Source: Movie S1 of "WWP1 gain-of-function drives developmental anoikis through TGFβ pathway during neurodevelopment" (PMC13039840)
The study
The authors express WWP1 variants (wild type, E798V, a hyperactive variant known from cancer research, and the catalytically inactive C890A) in embryonic mouse cortex and in cultured human cells, and ask how WWP1 activity affects developing neural cells.

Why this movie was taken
It belongs to the time-lapse imaging of human neural progenitor cells (hNPCs, derived from embryonic stem cells), grown on Matrigel and transfected with a GFP vector alone or a WWP1 construct co-expressing GFP. The available text does not say which construct is shown here; it could be the control or a WWP1 variant. Green is GFP, marking transfected cells. Blue is most likely the NucView caspase-3 substrate, a dye that becomes fluorescent when cleaved by active caspase-3. Widefield fluorescence, 37°C, 5% CO2, single panel. The printed clock runs from 0 to 24 hours over 25 frames, about 1 h apart; what 0 hour is counted from is not stated. No scale is given.

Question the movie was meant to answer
How do the shape, attachment and caspase-3 signal of GFP-positive cells behave over time, and what is the timing of any changes in individual cells?

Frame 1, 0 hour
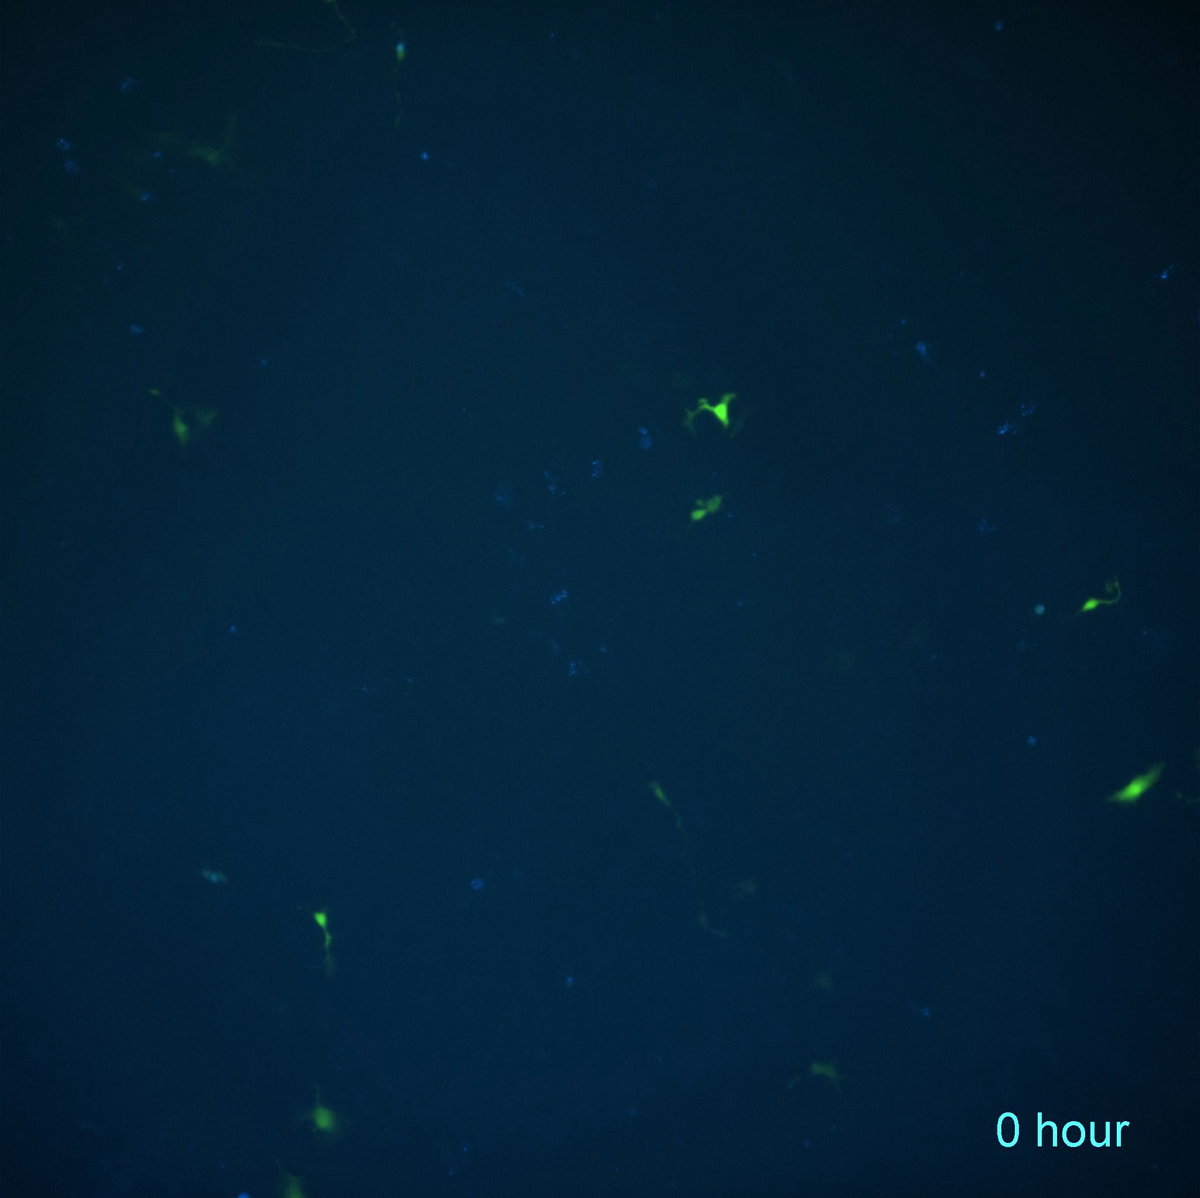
Human neural progenitors hold on to Matrigel through integrins, and that grip, pulled against by the actin cytoskeleton, keeps them spread and lets them extend processes. Only the transfected minority is seen here, because GFP fills their cytoplasm; untransfected neighbours probably occupy much of the dark space between. WWP1 tags proteins with ubiquitin, altering their stability or trafficking, so changing its activity could affect adhesion, shape or survival. The dye should report when executioner caspase-3 switches on. In apoptosis generally, caspases cut cytoskeletal and adhesion proteins, so a cell retracts, rounds and blebs, and the order of shape change and dye signal in each cell is what the movie can reveal.

At the start most GFP-positive cells look attached and viable: one is multipolar with several arms, one is a broad spindle, and others carry long, thin processes, including a lower-central cell whose single process runs many body lengths. Most have no obvious dye signal in their bodies. Their GFP levels vary widely, probably reflecting plasmid dose. A few cells show both signals: small compact ones, including a round one beside a process-bearing cell, and near the upper edge a cell that holds a dye spot while still carrying long processes. Dye signal at the start is thus not proof of a dying cell. Most dye-channel signal lies outside GFP-positive cells as specks and clusters, perhaps untransfected dying cells, debris or autofluorescence, so only new signal within a tracked cell will be convincing.

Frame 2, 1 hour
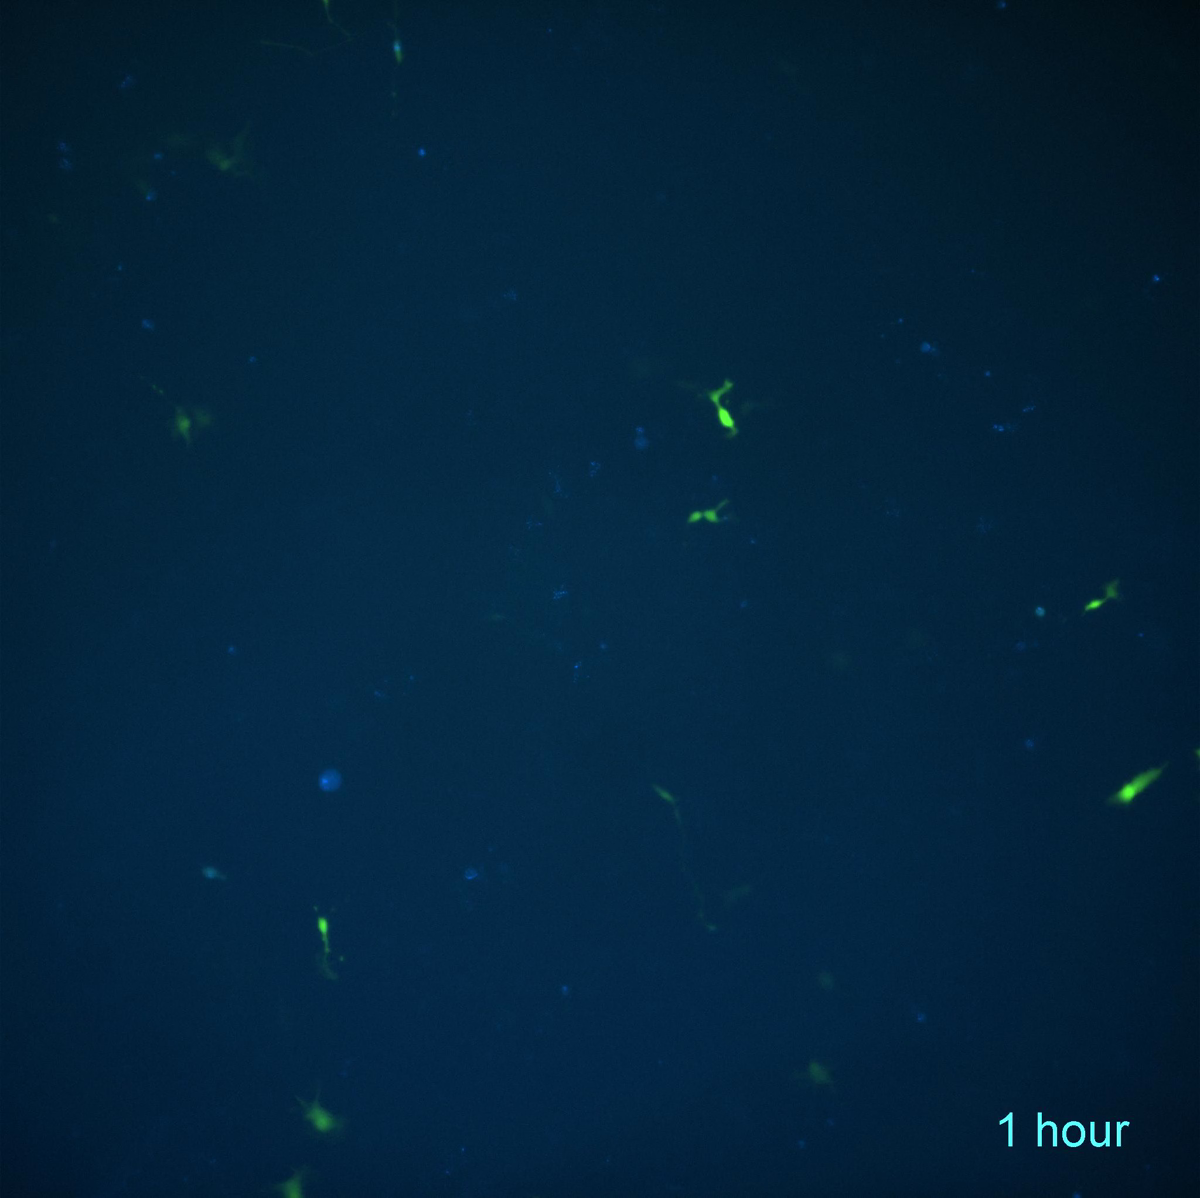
The GFP-positive progenitors are remodelling their shape while still attached, and none has clearly gained caspase-3 signal. The multipolar cell has drawn in its arms on one side and gathered its cytoplasm into an elongated body with one main branched process. The cell with the hooked process now has a shorter, more compact one, whereas the broad spindle cell has barely changed. Actin and myosin pulling against changing integrin contacts could do this within an hour, as in normal migrating progenitors, so retraction alone does not show that a cell is dying.

The clearest new dye signal is a smooth, round body with a brighter spot and no visible GFP, where none was seen an hour earlier. It is probably an untransfected cell that rounded up and activated caspase-3, but a dying cell that drifted in would look the same. The compact cell already carrying both signals is now more rounded, consistent with continuing death.

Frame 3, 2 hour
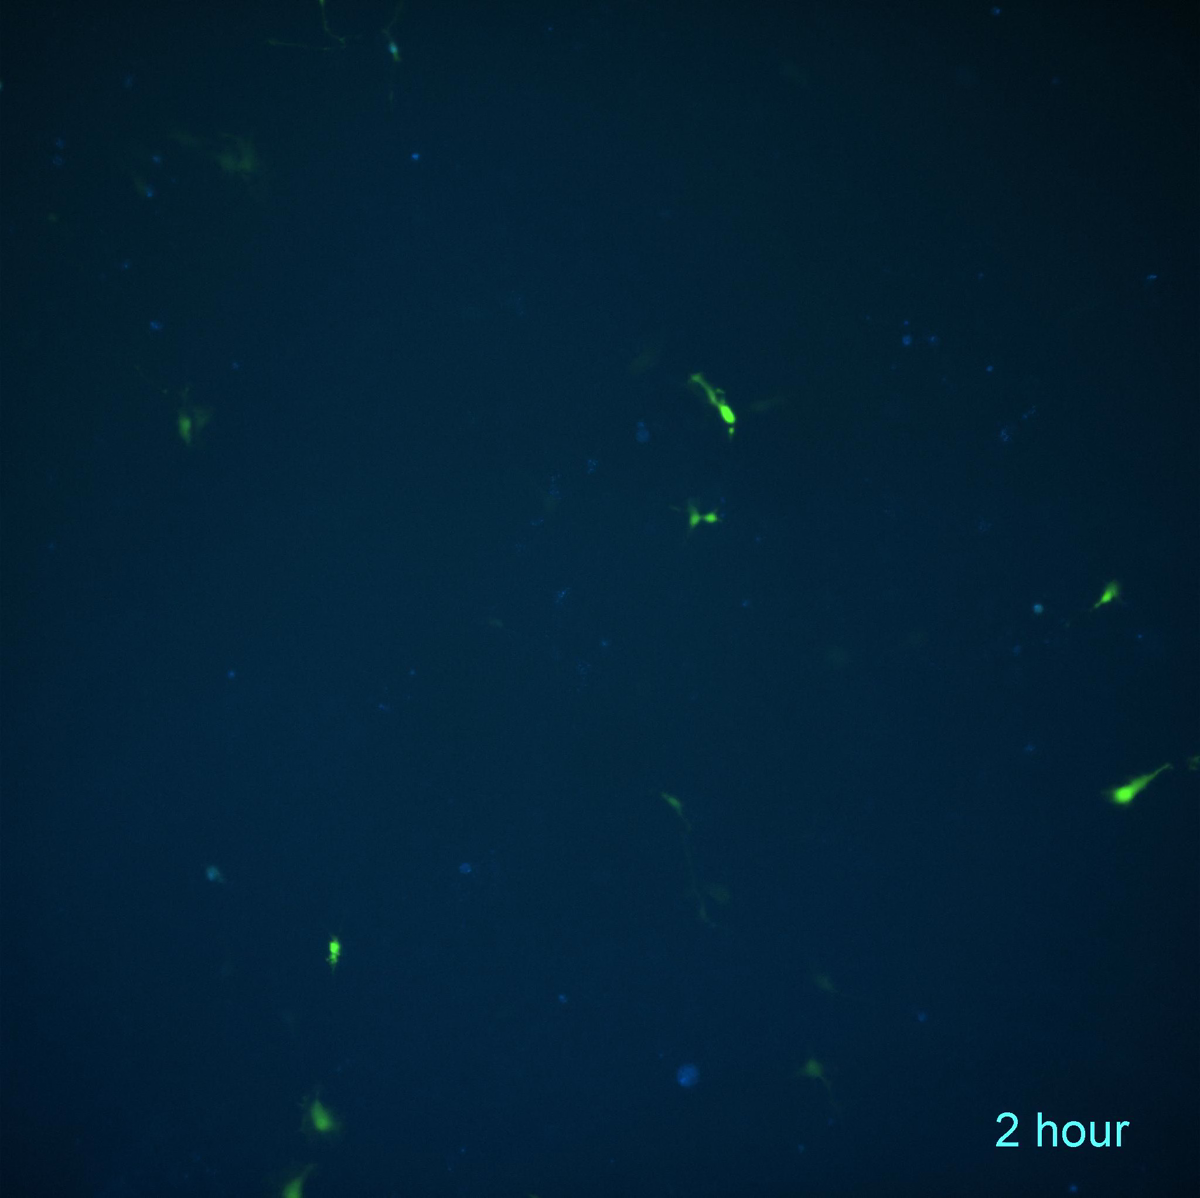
One transfected progenitor has lost its extended shape without switching on detectable caspase-3 signal. A cell that an hour ago still had a long single process has pulled nearly all of it in while its body slid along it, leaving a compact, knobbly, bright body. Strong actomyosin contraction with loss of integrin contacts would explain this. The knobs could be early apoptotic blebs, but they could also be remnants of the retracted process, and a cell preparing to divide or reattach might also round up. In neuronal cell lines, shrinkage, neurite retraction and blebbing can occur without caspase activity and can still be reversed (PMC10329692), so shape alone does not settle its fate.

Other progenitors are repolarizing while attached. The formerly multipolar cell has straightened its main process, and the broad spindle has become a teardrop with one tapering arm. The cell with the hooked process, near the small dual-signal body, has shifted its cytoplasm into its former hook, leaving a thin tail, as migrating progenitors often do.

The round, dye-positive body is gone from its earlier place and a similar one lies far away, so it was probably a loose, floating cell or debris rather than a death event at that site.

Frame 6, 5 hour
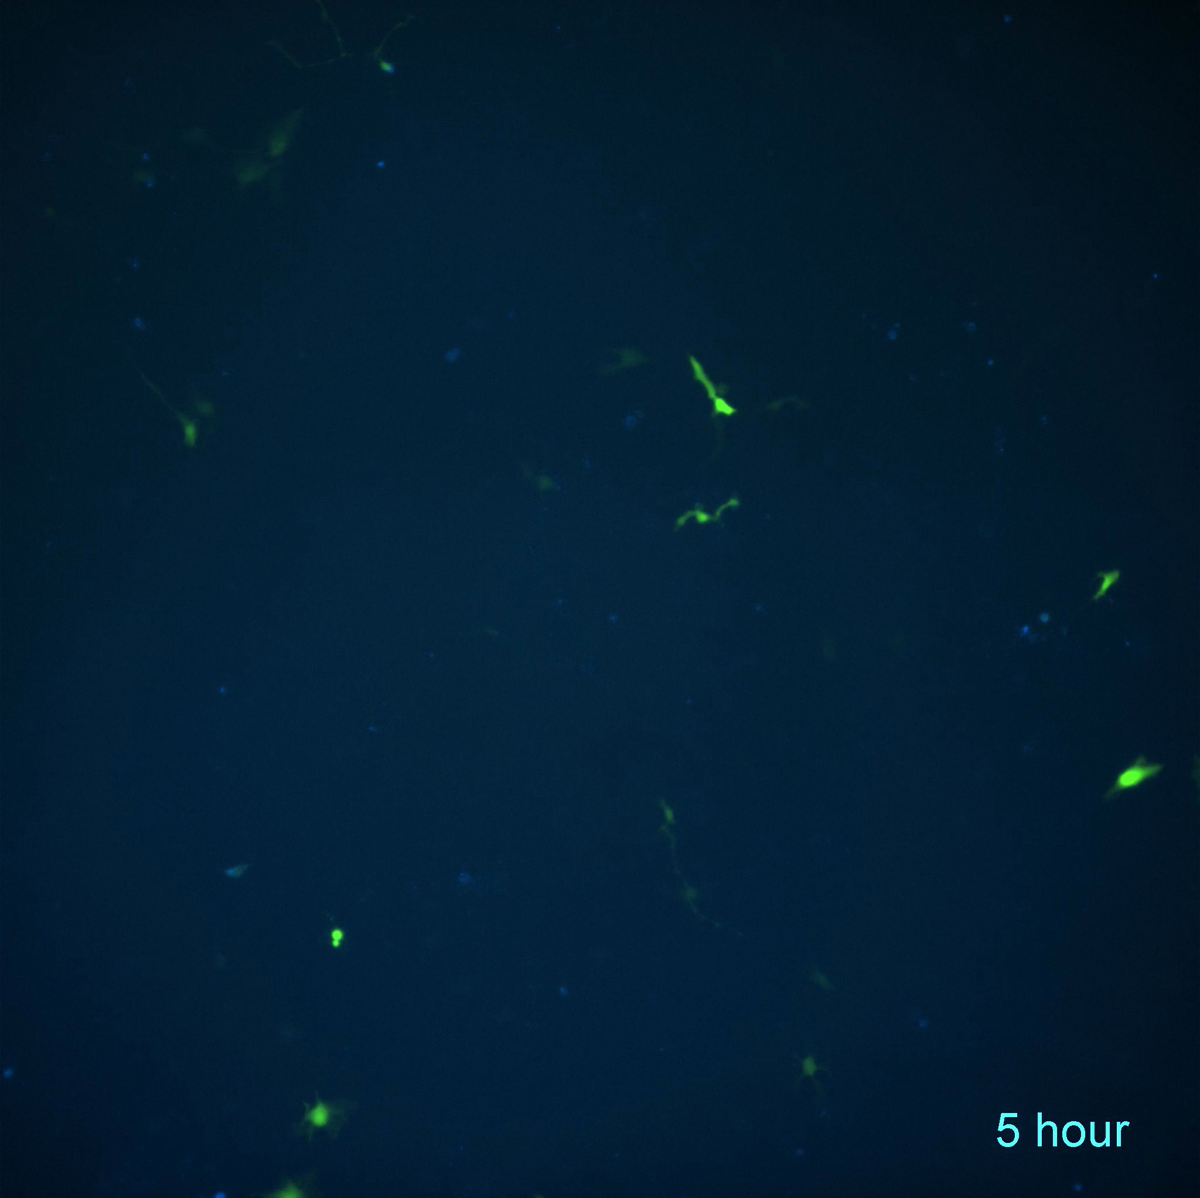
The rounded transfected progenitor has committed to a detached-looking state, still with no detectable caspase-3 signal. Within an hour its knobbly body became a tight bright ball with a smaller bead attached, and it stayed so through 5 hours. The unequal lobes and failure to respread make division less likely; sustained cortical contraction with a large bleb fits better, possibly as an early step in death.

Its transfected neighbours keep their grip and explore. The two-lobed cell sends out curved processes in opposite directions, the teardrop draws in its long arm and becomes a spindle, and a lower cell spreads into a spiky star. Such turnover needs working actin and integrin contacts.

Beside the small dual-signal body, GFP-negative spots brighten gradually in place, probably an untransfected cell dying. The dual-signal cell I read as dying has since elongated, so its dye signal may instead be engulfed debris or autofluorescence.

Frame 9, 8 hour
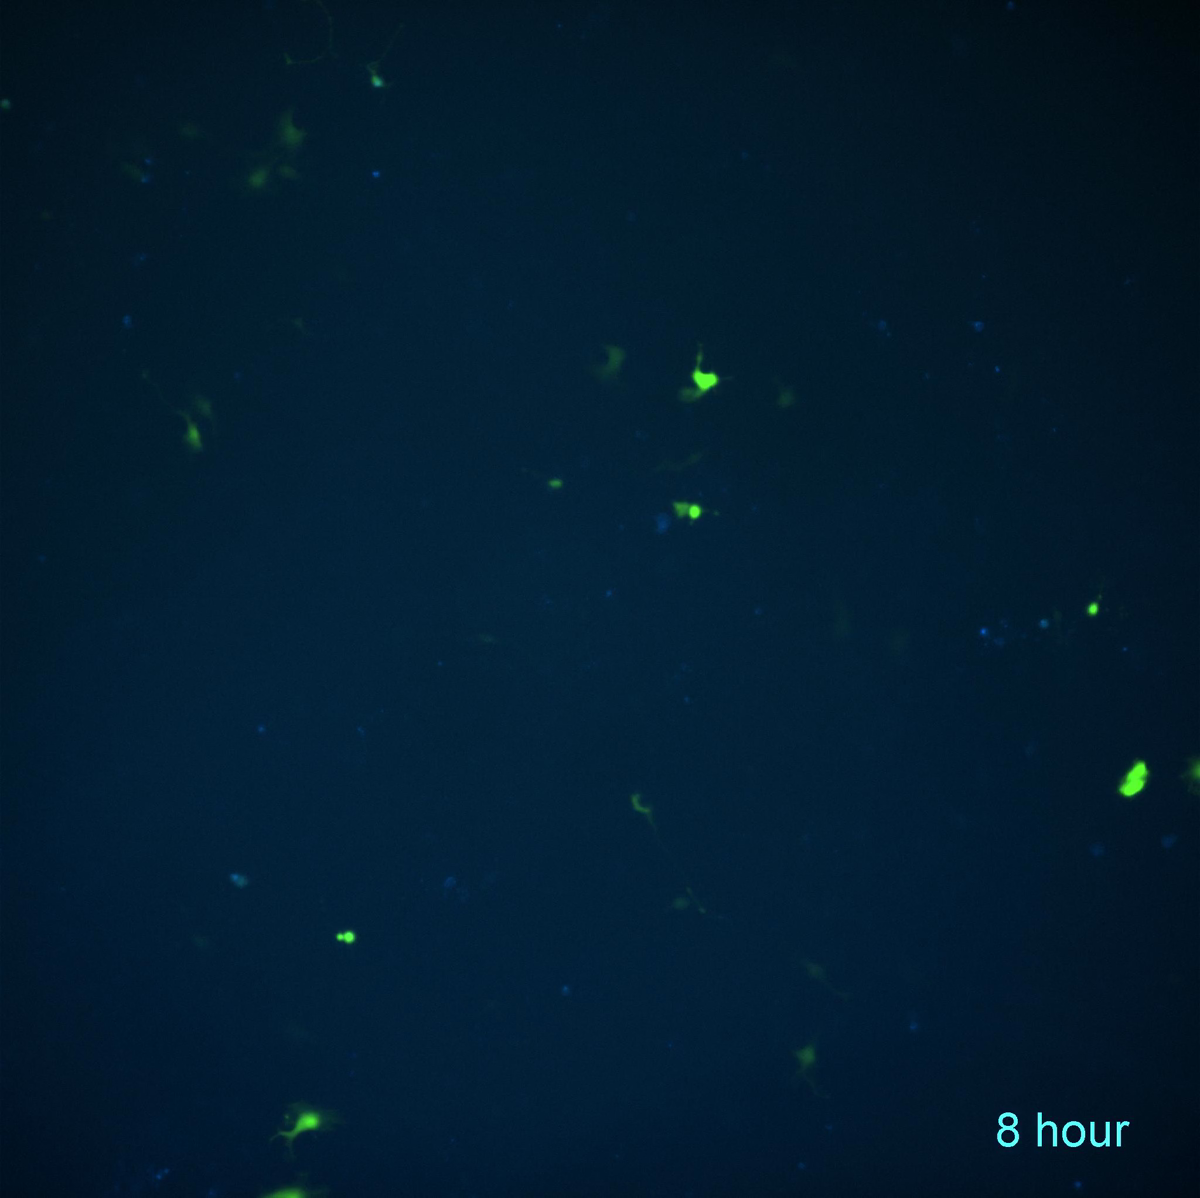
Two more transfected progenitors have rounded up, again with no clear caspase-3 signal. The spindle cell beside the small dual-signal body shrinks by 6 hours into a compact body bristling with short spikes, then by 7 to 8 hours into a small ball with a thin thread. The spikes resemble retraction fibres, membrane left at adhesions as the cortex contracts, so its grip probably fails piecemeal. A dimmer central cell, spread with one process at 5 hours, contracts by 6 and is a smooth, dye-negative ball at 7 and 8 hours. The first rounded cell stays a ball with a bead and keeps its GFP, so its membrane is probably not leaking. Its dye-channel level is only beginning to creep up, which is too weak to call activation.

Other cells contract too. The two-armed cell folds in its processes around a rounded body, and the formerly multipolar cell shortens into a thick body with one thin process. These could still re-extend. The large teardrop-turned-spindle cell shortens gradually, then becomes two similar-sized bright lobes between 7 and 8 hours. That could be division or contraction with blebbing; two respreading daughters would favour division. Not all lose shape: the spiky star cell has polarized with a curved arm.

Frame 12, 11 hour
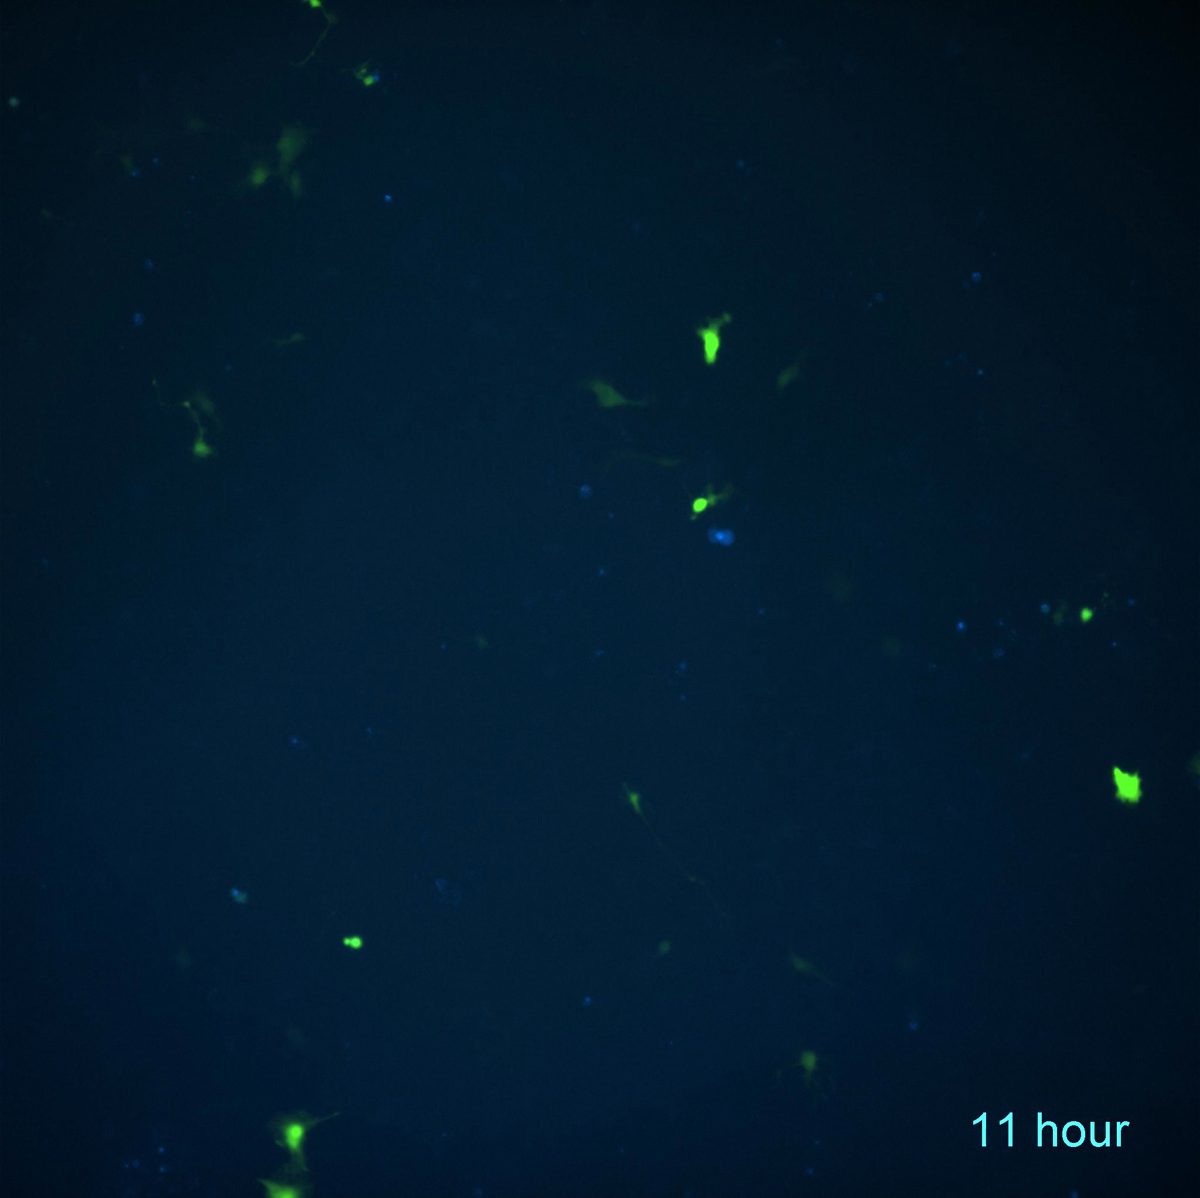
The small central progenitor that rounded up earlier now gives the clearest caspase-3 activation so far. It is still GFP-positive and dye-negative at 8 hours. By 9 hours its dye signal has jumped about tenfold in a ball of the same size at nearly the same place. Its GFP falls to about half by 10 hours and further by 11, when the dye is fading too. Caspase activation followed by membrane leakage explains this order well. Activation came about two hours after it became a ball, so here loss of shape preceded the dye.

Rounding does not always bring a strong dye signal: both other rounded cells remain GFP-bright, with only a weak, slowly rising dye-channel level. Near the upper edge, the process-bearing cell with a dye spot changes the arrangement of its lobes and short arms but stays whole, so its dye may be an engulfed fragment or a stuck neighbour. The bright two-lobed cell merges into one body, then puts out short, angular protrusions, so my division reading is now unlikely; it may be regaining some grip.

Other cells stay dynamic: the two-armed cell re-extends dim arms beside a brightening GFP-negative, dye-positive body, probably an untransfected dying cell. The curved cell in the lower centre straightens and keeps its very long, thin process.

